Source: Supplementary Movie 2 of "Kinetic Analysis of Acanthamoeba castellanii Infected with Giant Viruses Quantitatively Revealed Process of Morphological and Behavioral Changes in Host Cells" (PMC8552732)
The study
The authors film living, unlabelled amoebae infected with one of four giant viruses, and use image-analysis software to measure the number, shape and movement of the cells over time.

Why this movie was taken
It is the recording for Mimivirus shirakomae. Phase contrast, ×20 objective, no stain or fluorescent marker. Four wells of one microplate are shown together, with the multiplicity of infection (MOI, virus dose per cell) printed in each corner: 0, uninfected control (top left); 1 (top right); 10 (bottom left); 100 (bottom right). Images were taken every 40 s for 32 h, after 2 h of settling on the microscope; 3 s of movie is 1 h. No scale bar or clock. The field moves between wells during capture, so whole-image shaking can be an artefact.

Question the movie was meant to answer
Do the shape, movement and number of the amoebae change after adding this virus, when, and does it depend on dose?

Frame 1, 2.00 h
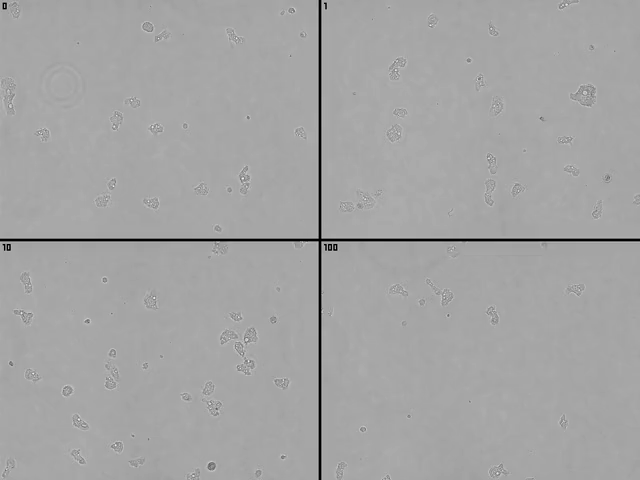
These are Acanthamoeba trophozoites, the feeding and crawling stage, settled on the well floor. Actin assembly normally pushes out broad lobes and fine spiny acanthopodia, while adhesion and myosin contraction let the cell move forward; food is taken up by phagocytosis, and a contractile vacuole expels excess water. Mimiviruses are known from other work to exploit this appetite: the large particles are engulfed, open inside the phagosome, and build a cytoplasmic factory whose progeny are released when the host lyses. The experiment asks whether, when and at what dose this takeover stops crawling, rounds the cells and limits their number.

At 2 h, amoebae in all four wells still look like healthy trophozoites. Most are spread, irregular or elongated, with ragged edges and granular cytoplasm containing clear round vacuoles, some probably contractile. A few compact, round cells occur even without virus, so rounding alone does not yet signal infection; they may be loosely attached, dividing or dying. One unusually large cell at MOI 1 may be multinucleate or simply well spread. The MOI 100 field starts with fewer amoebae, so each well needs comparison with its own baseline. Uptake may have begun, but no dose-dependent shape change is evident, and one frame cannot show motility.

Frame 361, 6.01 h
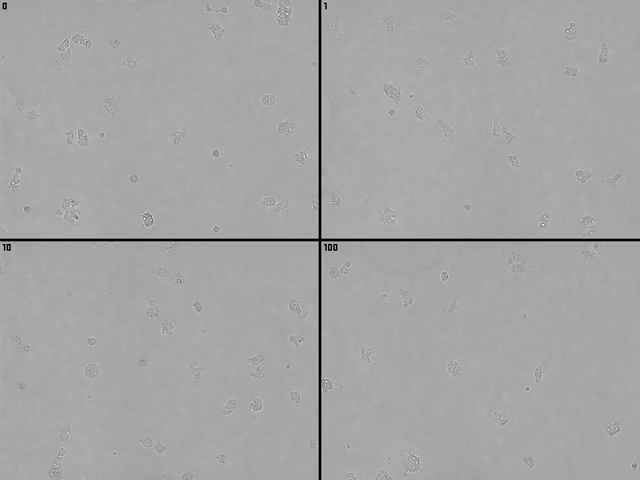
The amoebae are still crawling at every dose, so four hours have not visibly stopped the actin-driven cycle of protrusion, adhesion and retraction. In all four wells the cells have regrouped into new arrangements, which a simple shift of the field cannot explain, and most remain ragged, lobed and vacuolated. In the uninfected well, two small bodies are joined by a thin strand. They were already linked this way at 5.73 h, drew together into one compact body by about 5.9 h, and have pulled apart again. Daughters still tethered by a late cytokinetic bridge would behave like this, but so would one small cell that stretches and recoils; the re-merging makes the single cell as likely.

Several compact or round cells sit at MOI 10, but the control has them too and their number fluctuates, so this is not yet a cytopathic effect. The MOI 100 field now holds slightly more amoebae, probably by migration or a moved field, so its sparse start was likely a sampling effect.

In other mimivirus work, entry, an eclipse phase and early factory building precede obvious rounding. Infected cells here may be in that silent phase, but unlabelled images cannot confirm it.

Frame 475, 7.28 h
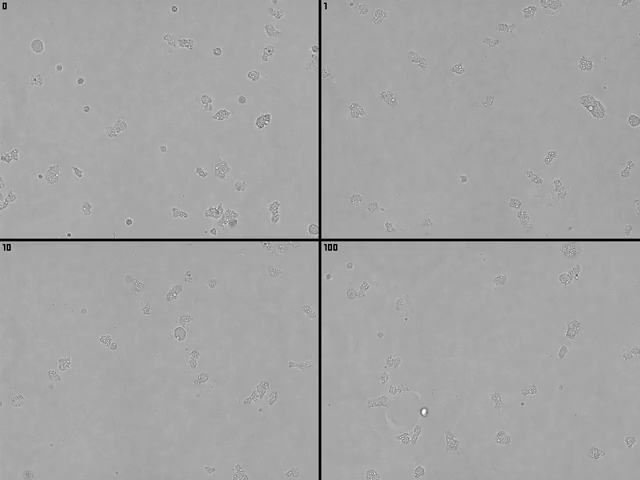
The amoebae remain motile and well attached at every dose, so about seven hours with the virus has not visibly shut down the crawling machinery. At MOI 1, what is probably one very large trophozoite crosses much of the field, changing from a broad, flattened disc to a compact, slug-like body. Its prominent clear vacuole may be the contractile vacuole or a large food vacuole. Such reshaping needs actin assembly and contraction; its size suggests a multinucleate cell, but nuclei cannot be resolved.

The uninfected well now has at least as many small, compact, round bodies as the infected wells, which further weakens rounding as a sign of infection here. MOI 100 again holds many ragged, vacuolated cells after dipping between these times, so its count still reflects cells and field moving rather than growth or death. A bright refractile body beside a faint, oversized outline appears there, perhaps debris or a cell remnant, but no amoeba was seen to burst. Any viral factories being built remain hidden.

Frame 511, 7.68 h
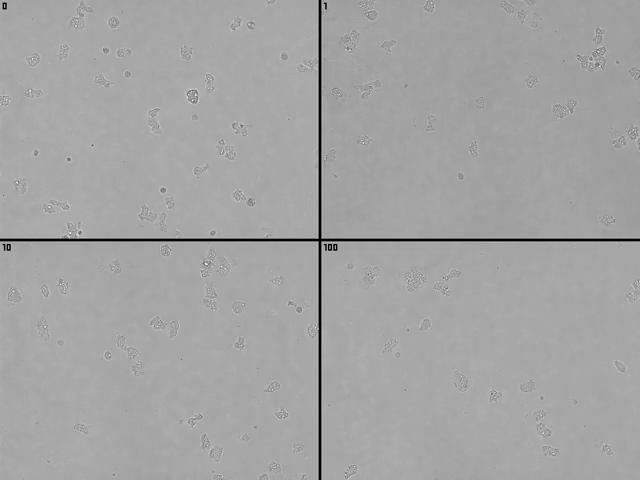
Crawling continues at every dose, and the trophozoites are sorting more clearly from the bodies that cannot crawl. At MOI 1 one small, compact amoeba hardly moves while its neighbours reshape and travel past it, so their displacement is true locomotion rather than a shifting field. The giant trophozoite also crawls to the edge and out of view, still reshaping, so its absence is not lysis. Probably one other amoeba carries a dark, round inclusion as it travels, perhaps ingested material or an attached small cell.

In the uninfected well, several small round bodies drift together in nearly the same direction, while a large vacuolated amoeba moves against them. They are probably rounded cells with little or no active crawling, carried by fluid or field movement.

At MOI 100 the refractile body and its faint outline drift out of view, favouring floating debris over a burst cell. The remaining amoebae stay lobed and vacuolated, so the lower count does not show killing.

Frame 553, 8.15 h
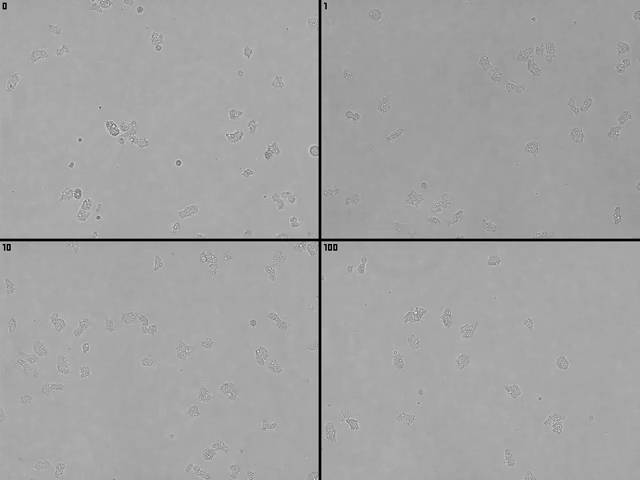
An amoeba at MOI 1 has probably just divided, so at least some virus-exposed cells can still complete a cell cycle at about 8 h. An irregular, spread cell gave way to a smooth, round one at the same spot, which held that form for several minutes and then became two smaller round bodies pressed together. This order fits mitotic rounding, when adhesion and protrusion are withdrawn, followed by an actomyosin ring pinching the cell in two. Two cells meeting is less likely, though nuclei are not visible. The parent may have escaped infection: at MOI 1, random delivery would leave about a third of cells without virus.

Nearby, crawling amoebae repeatedly touch what is probably the same small, compact body without evident engulfment, since it later lies free beside them.

At MOI 10 and 100 the amoebae remain ragged, vacuolated and motile, with few round cells, while the uninfected well has more. Neither dose-dependent rounding nor cell loss is evident yet.

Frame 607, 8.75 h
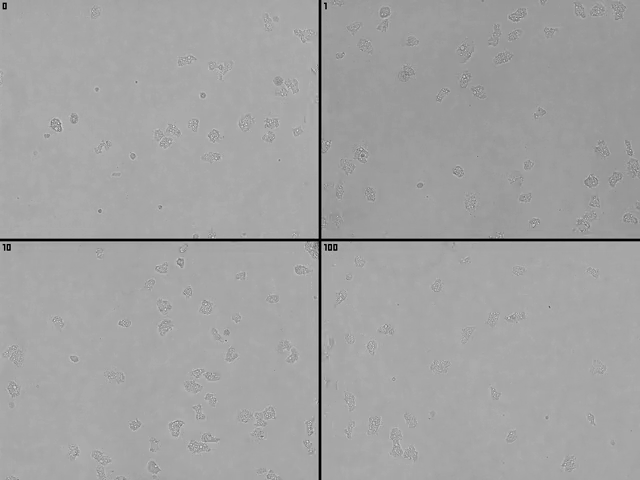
At MOI 1, a second amoeba has divided, so a complete cell cycle in the presence of virus is not a one-off. A textured, compact cell was smooth and round by 8.40 h, stayed in place until 8.57 h, and at 8.62 h had become two ragged, vacuolated cells side by side at the same spot, which then moved apart. About ten minutes of mitotic rounding, then cytokinesis and re-spreading, explains this well; no other cell was close enough at 8.57 to 8.62 h to make chance meeting a good alternative. The earlier round pair was gone by 8.25 h, with ragged, spread amoebae nearby that may include its daughters. Both parents may be uninfected, or host mitosis may not yet be blocked.

Another cell, near the well image's upper border, behaves differently. It has been smooth and round since about 7.84 h and has not split, too long for mitosis of this pace; it may be stressed, encysting or infected.

The small compact body stayed almost fixed for 36 minutes while crawling amoebae crowded it and moved on without engulfing it, so their displacement is real locomotion.

The uninfected and MOI 10 amoebae still reshape and disperse. Those at MOI 100 look fainter, perhaps flatter or slightly out of focus, but remain lobed and motile. Dose-dependent rounding or loss is still not evident.

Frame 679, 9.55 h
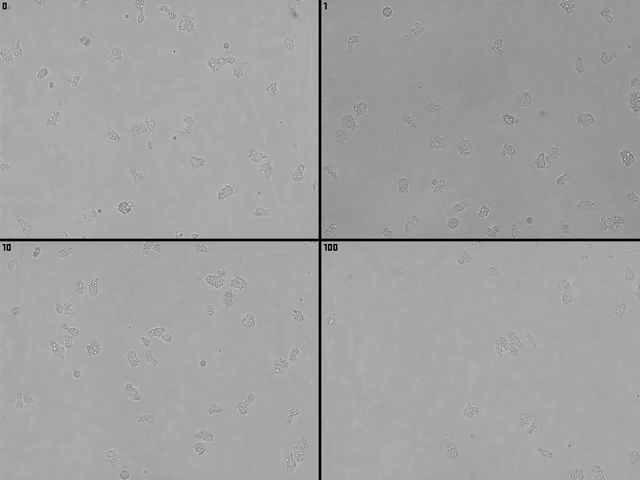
Host division continues at MOI 1 and may be occurring even at the highest dose. At MOI 1, a large, spread, vacuolated amoeba rounds up from about 9.18 h, is a smooth sphere by 9.29 h, is pinched into two lobes at 9.40 h and has become two spread cells side by side by 9.46 h. The furrow at the same spot makes this a clear cytokinesis, although a neighbour briefly touches the sphere beforehand.

At MOI 100, a cell was smooth, round and stationary from 8.85 to 9.18 h, then a dense two-lobed body lay there at 9.24 h. A second, larger cell was round from 9.13 to 9.24 h, and two bodies stood at its place by 9.29 h. Both fit mitotic rounding followed by cytokinesis, but no furrow was caught and neighbours could have met there. If they are divisions, escape is a poor explanation: at MOI 100 random delivery would leave almost no cell without virus. Either uptake is less efficient than the nominal dose, or infection has not yet blocked mitosis.

The small compact body stayed free until 9.42 h; an amoeba occupies its place at 9.55 h, so it may be covered, displaced or engulfed.

Elsewhere, ragged trophozoites keep crawling at every dose. The sparser MOI 100 field fits earlier sampling swings, and no lysis was seen.

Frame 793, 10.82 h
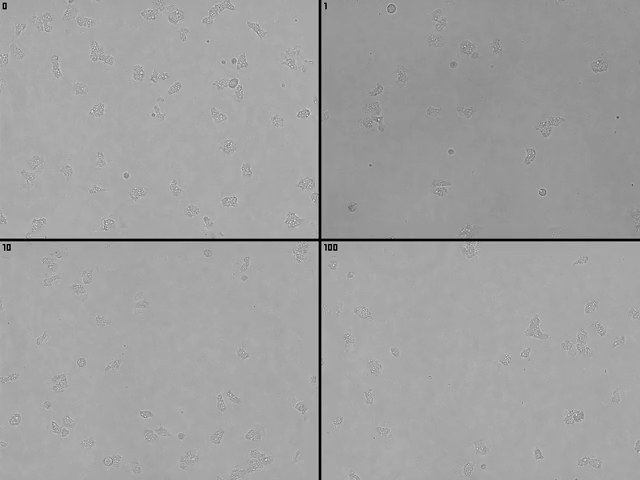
At about 11 h the trophozoites still crawl, spread and hold their vacuolated, ragged shape at every dose, so the virus has not visibly disabled actin-driven movement. Two amoebae at MOI 1 stand apart. One, near the well image's upper border, has now been smooth and round for about 3 h, shifting only slightly. Another is round and fixed from at least 10.24 to 10.82 h, while the amoebae beside it crawl away. Both have been round far longer than the roughly ten-minute mitotic spheres seen in this well, and neither has visibly split. They have probably lost active adhesion and protrusion through encystment, stress, death or infection, which cannot be told apart without a label, and the control also contains round cells.

The small compact body lies free again by 9.63 h after an amoeba had covered its place, so it was passed over, not eaten.

MOI 1 now has clearly fewer amoebae. Because the long-lived round cells barely shift, field movement explains little of this; most probably crawled out of view, though brief losses could be missed. MOI 100 holds more cells than before and the control stays crowded, so the counts show no dose order and no killing.

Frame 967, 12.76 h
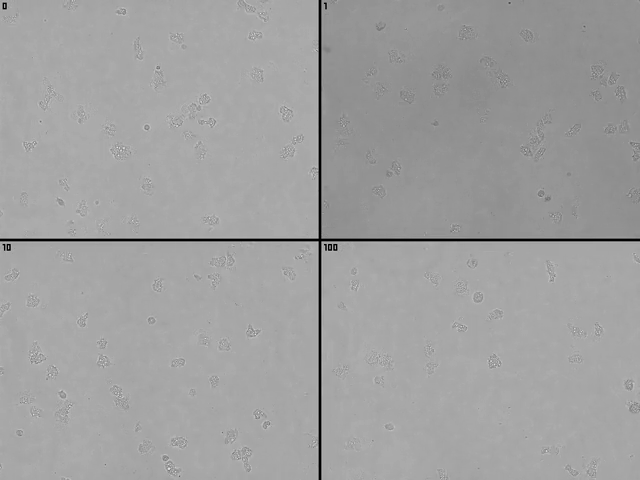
The amoebae at MOI 1 have repopulated their field, so the earlier thinning there was migration, not killing. The round cell noted in the lower part of that well stays in place, so the field has not simply moved; most newcomers must have crawled in, with some division possible. That cell has now been smooth and almost motionless for about 2.5 h, too long for mitotic rounding. Trophozoites reach it, press against it or overlap it, then leave without engulfing it. It still adheres but no longer protrudes; an early cyst, a dying cell or an infected one are all possible.

At MOI 100, a large cell has been round at the same spot since about 12.5 h. That suits mitosis or early rounding, but no cleavage is visible.

Most cells at MOI 10 and 100 remain ragged, vacuolated and motile, while the control has thinned. With the prototype mimivirus in the same host, half the cells were round after about 9 h at MOI 10 and 12 h at MOI 1, whereas lysis began only at about 20 h [PMC11285858]. The absence of rounding here, even at MOI 100, therefore points to slow replication or few productive infections; the absence of lysis is expected at this stage.

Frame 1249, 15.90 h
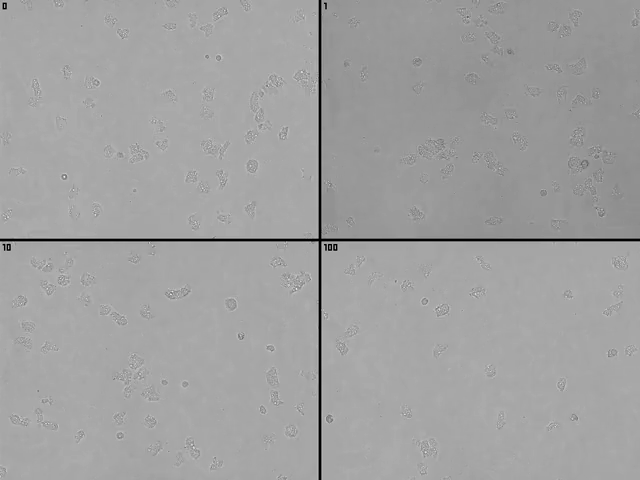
The amoebae still crawl and adhere at every dose near 16 h, and at MOI 100 they are still dividing. There, a ragged cell became a smooth sphere by 14.25 h, held still for about 17 minutes, stood as two small touching spheres at 14.58 h, and was two ragged, spread daughters by 14.64 h. The large round cell seen there at 12.76 h probably divided too: two small bodies replaced it at 12.80 h, beside a passing amoeba. Mitotic rounding, cytokinesis and re-spreading can thus be completed at the highest dose more than 14 h in. Since random delivery at MOI 100 would spare almost no cell, either uptake is inefficient or infection has not blocked the host cell cycle.

At MOI 1, many trophozoites pack into a sheet by 13.80 h, disperse by 14.33 h, and another tight group stands by 15.90 h. The quick dispersal argues against lasting fusion. Similar groups form at MOI 10 and in the uninfected well, so contact is probably a matter of chance and crowding.

The round cell low in the MOI 1 well has not crawled for over 5 h, while neighbours reach it and leave. Early encystment or death fits best; a stalled infection remains possible.

At MOI 100, a small compact body held its place through 15.4 h while the field thinned, then refilled, which favours migration over killing. MOI 10 has several rounded cells, but so does the control; no dose-dependent cytopathic effect is clear.

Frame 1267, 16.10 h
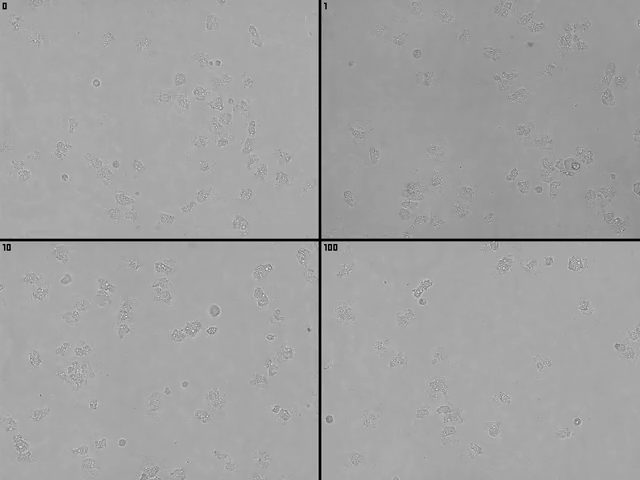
The trophozoites keep crawling and rearranging at every dose over these 12 minutes, while the bodies that have lost protrusive activity stay behind. At MOI 1 the tight group loosens within minutes, again indicating temporary contact, and the long-lived round cell still barely shifts. Nearby, a large, smooth amoeba meets a small refractile body, which then overlaps the amoeba's outline and stays there among crowding cells. This could be the start of phagocytosis, but the amoeba may simply be passing over or under it.

In the uninfected well, an amoeba overlapping a round body moves off and leaves it uneaten. At MOI 100 an elongated, vacuolated amoeba keeps touching a fixed round cell without visible uptake, so such contact is not sufficient for engulfment.

A large round cell at MOI 10 shifts steadily while a smaller one nearby stays fixed. It probably drifts or glides on weak adhesion; mitosis remains possible, without visible cleavage. No lysis or dose-ordered rounding is apparent.

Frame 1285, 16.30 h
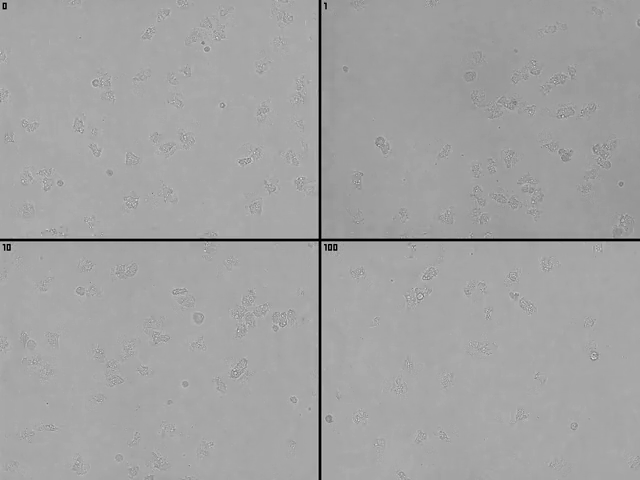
The trophozoites remain strongly motile at every dose, and their traffic is now testing how firmly the rounded bodies adhere. At MOI 1, the refractile body that seemed to be entering a large amoeba lies compact beside, not inside, a cell by 16.23 h, so my possible phagocytosis was more likely overlap. The long-lived round cell held its place through 16.20 h, then could not be identified there. Neighbours may have displaced or covered it; no lysis was seen. Another round body had barely shifted until about 16.1 h; once an amoeba reached it, the pair set off together and has travelled steadily since, while a small compact body nearby stays put. Movement that begins at contact suggests the amoeba drags it by adhesion rather than fluid carrying it.

At MOI 10 the large round cell keeps sliding without cleavage while its smaller neighbour stays fixed, which favours weak adhesion over mitosis. Round bodies also stay fixed at MOI 100 and without virus, where an amoeba now touches one. Dose-ordered rounding or loss is still absent.

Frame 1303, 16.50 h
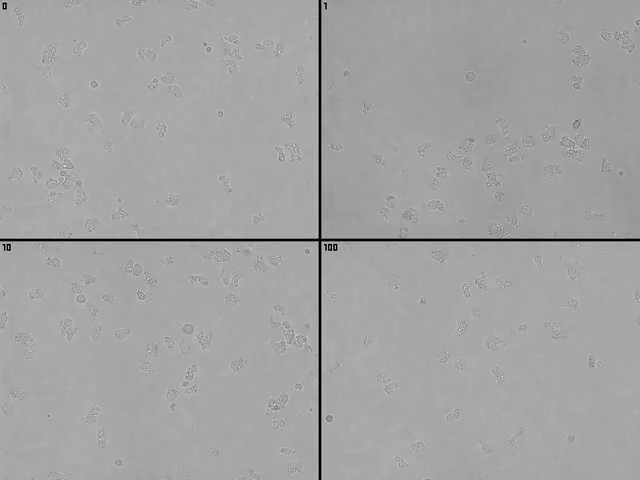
The trophozoites are still crawling and regrouping at every dose at 16.5 h, and they keep treating the rounded cells as obstacles rather than food. In the uninfected well, the amoeba touching a round cell left within about six minutes, with that cell intact. At MOI 100, a round body overlapped by amoebae is likewise left free in nearly the same place. Brief contact may simply fail to trigger a phagocytic cup.

At MOI 1, one round body has moved well down the field beside an amoeba, while another smooth, round cell stayed fixed. Well-wide flow or field movement would shift both, so towing by the amoeba is now more likely than drift. The fixed cell has shown no cleavage for 12 minutes; mitosis or early rounding both remain possible.

The large round cell at MOI 10 still slides slowly without dividing. Amoebae also bunched around a round body without virus, so such gathering does not require infection. No lysis or dose-ordered rounding is evident.

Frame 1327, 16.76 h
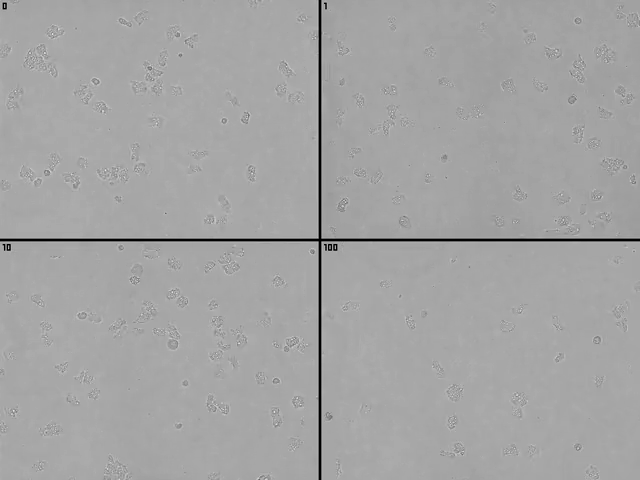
The trophozoites still protrude, grip and crawl at every dose. At MOI 1, the crowded group disperses through the field, again showing that contact is temporary.

Rounding also appears reversible there. The smooth, round cell I had left open turned textured by 16.54 h and was gone from its place by 16.59 h, with ragged amoebae close by. Re-spreading, perhaps after mitosis, fits better than encystment or death, although no furrow was seen and neighbours could have replaced it. Lower in that well, a large vacuolated amoeba had probably rounded by 16.54 h and has stayed put since; mitosis and early infection both remain possible.

A small dark body travelled with an amoeba until 16.54 h, then lay free. It was probably stuck to the surface, not engulfed, which supports towing by adhesion.

The MOI 10 round cell keeps gliding slowly without cleavage, making mitosis less likely. Round cells also persist at MOI 100 and without virus. No lysis or dose-ordered rounding is evident.

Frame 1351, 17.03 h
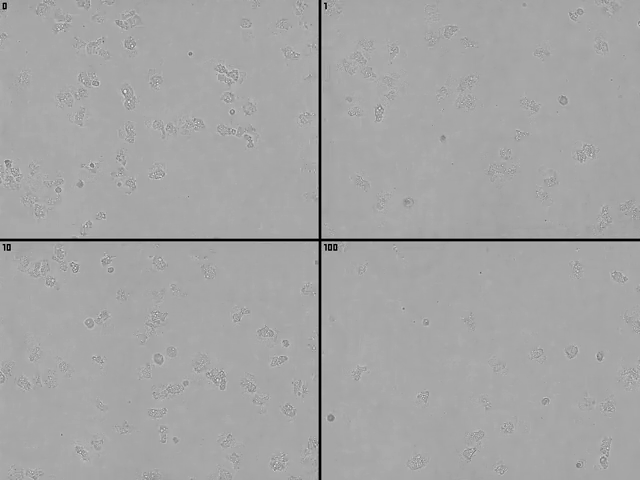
The rounded amoebae are revealing how weakly some of them adhere, while the trophozoites still crawl under their own power at every dose. At MOI 1, the large vacuolated cell that rounded by 16.54 h now slides slowly, at the same pace and in the same direction as a small compact body well away from it; both begin to move at about 16.8 h. A third round cell shifts only slightly in another direction, so the whole field has not simply moved. Gentle flow acting on unequal grip probably explains this. A fixed neighbour therefore does not rule out flow, and the case for towing now rests on that earlier body having set off only when an amoeba reached it. A dense, vacuolated amoeba travels about five times farther, reshaping as it goes: active locomotion.

The sliding cell has stayed round for about 30 minutes without cleavage, making mitosis less likely; early infection, stress or encystment remain possible. At MOI 10, the gliding round cell now has a paler round neighbour, but it has not evidently shrunk, so division is not indicated. MOI 1 has thinned, probably by emigration, and no lysis or dose-ordered rounding is evident.

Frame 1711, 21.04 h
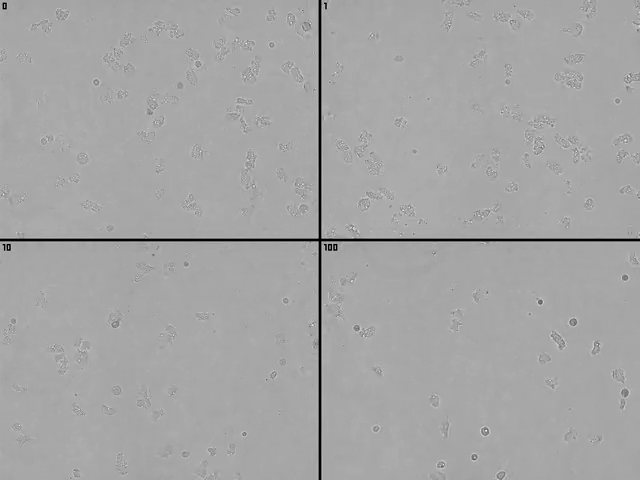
The amoebae at MOI 100 include more rounded cells than before, but as a population they still crawl as fast as they did hours ago: at best this is the first hint of a dose effect, about 21 h in. Smooth, dense round cells now make up roughly a third of that field, up from about a fifth to a quarter at 17 h. At least two keep their places from 20.37 to 21.04 h without visible cleavage, while ragged neighbours rearrange, so ordinary mitosis fits poorly. Late infection, when the viral factory has taken over the cell and the actin cortex rounds up, is one explanation; encystment or stress would look the same.

MOI 10 has a moderate share of round cells, while MOI 1 and the control both have few and cannot be told apart. MOI 1 had refilled with lobed, vacuolated trophozoites by 18.37 h and stayed crowded, which supports migration, perhaps with some division, over killing. The MOI 10 field has thinned, but emigration could explain that, and no cell was seen to lyse. The share at MOI 100 was just as high in the first hours, so a passing fluctuation is not excluded.

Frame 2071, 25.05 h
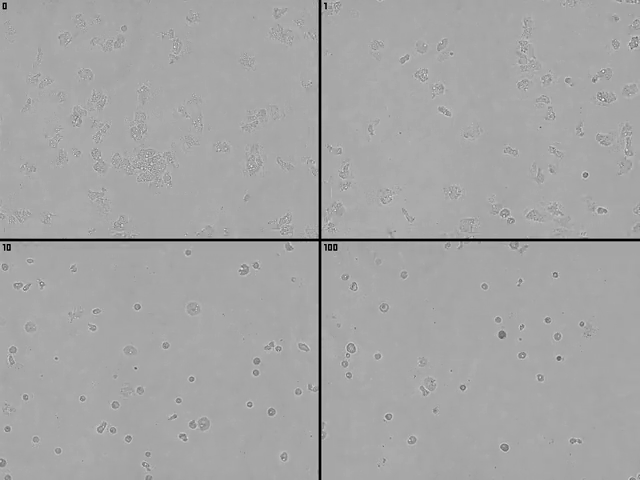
The amoebae at MOI 10 and 100 have now largely lost their spread, crawling form: this is the first clear virus- and dose-dependent change, and the higher dose leads. Crawling at MOI 100 fell to three quarters of its earlier level by about 22.7 h and to half by 23.9 h; MOI 10 reached the same points at about 24.0 and 25.0 h. Rounding followed the slowing, with smooth, round cells abundant at MOI 100 by about 23.5 h and at MOI 10 by about 24.5 h. The uninfected amoebae stay lobed, vacuolated and mobile, even crowding into a large group, so general ageing or starvation is unlikely.

Probably most cells have reached late infection nearly together, with the viral factory and host damage collapsing protrusion; actin filaments are lost as mimivirus-infected Acanthamoeba round up [PMC9769910]. Virus-triggered encystment is not excluded. Tenfold more virus gains only about an hour, which suggests near-saturation. MOI 1 has only a few round cells, so fewer cells were probably infected at first.

Adhesion weakens at the same time: most of the newly round cells already slide slowly, together, in one direction within each well, while a few keep their places. Gentle flow acting on poorly attached cells explains this best. Many rounded bodies remain, and lysis was not seen. The 21 h excess at MOI 100 was modest, since ragged cells still dominated at 21.7 h.

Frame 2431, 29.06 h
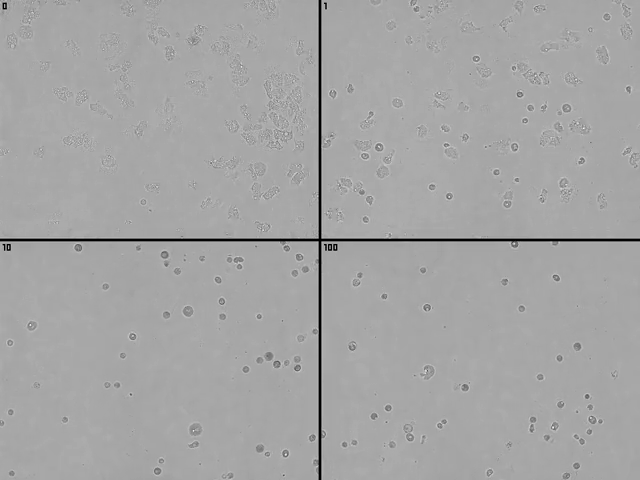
The takeover has now reached MOI 1, so the virus dose sets when the amoebae collapse, not just whether they do. Round, dense cells began to increase there from about 27 h and now make up roughly two fifths, mixed with lobed, vacuolated trophozoites; overall crawling has fallen only slightly. The uninfected amoebae remain spread and regroup freely, so ageing still explains this poorly. The onset lags MOI 10 and 100 by about 4 to 5 h and is more gradual. That is probably too short for a full second cycle begun at their mass rounding. A lower particle number may be enough: with the prototype mimivirus, MOI 1 cells rounded about 3 h later than MOI 10 cells [PMC11285858]. Later uptake, or spread from a few early-lysing cells, could add to it.

At MOI 10 and 100 almost every remaining cell is round and active crawling has nearly stopped. Two large round amoebae at MOI 10 hold their places for all 4 h, but most of the smaller ones slide slowly the same way, at first about four in five and later about half, so weakened adhesion came with rounding. Both wells keep many intact-looking bodies, so rounding precedes any mass lysis by hours; encystment is not excluded.

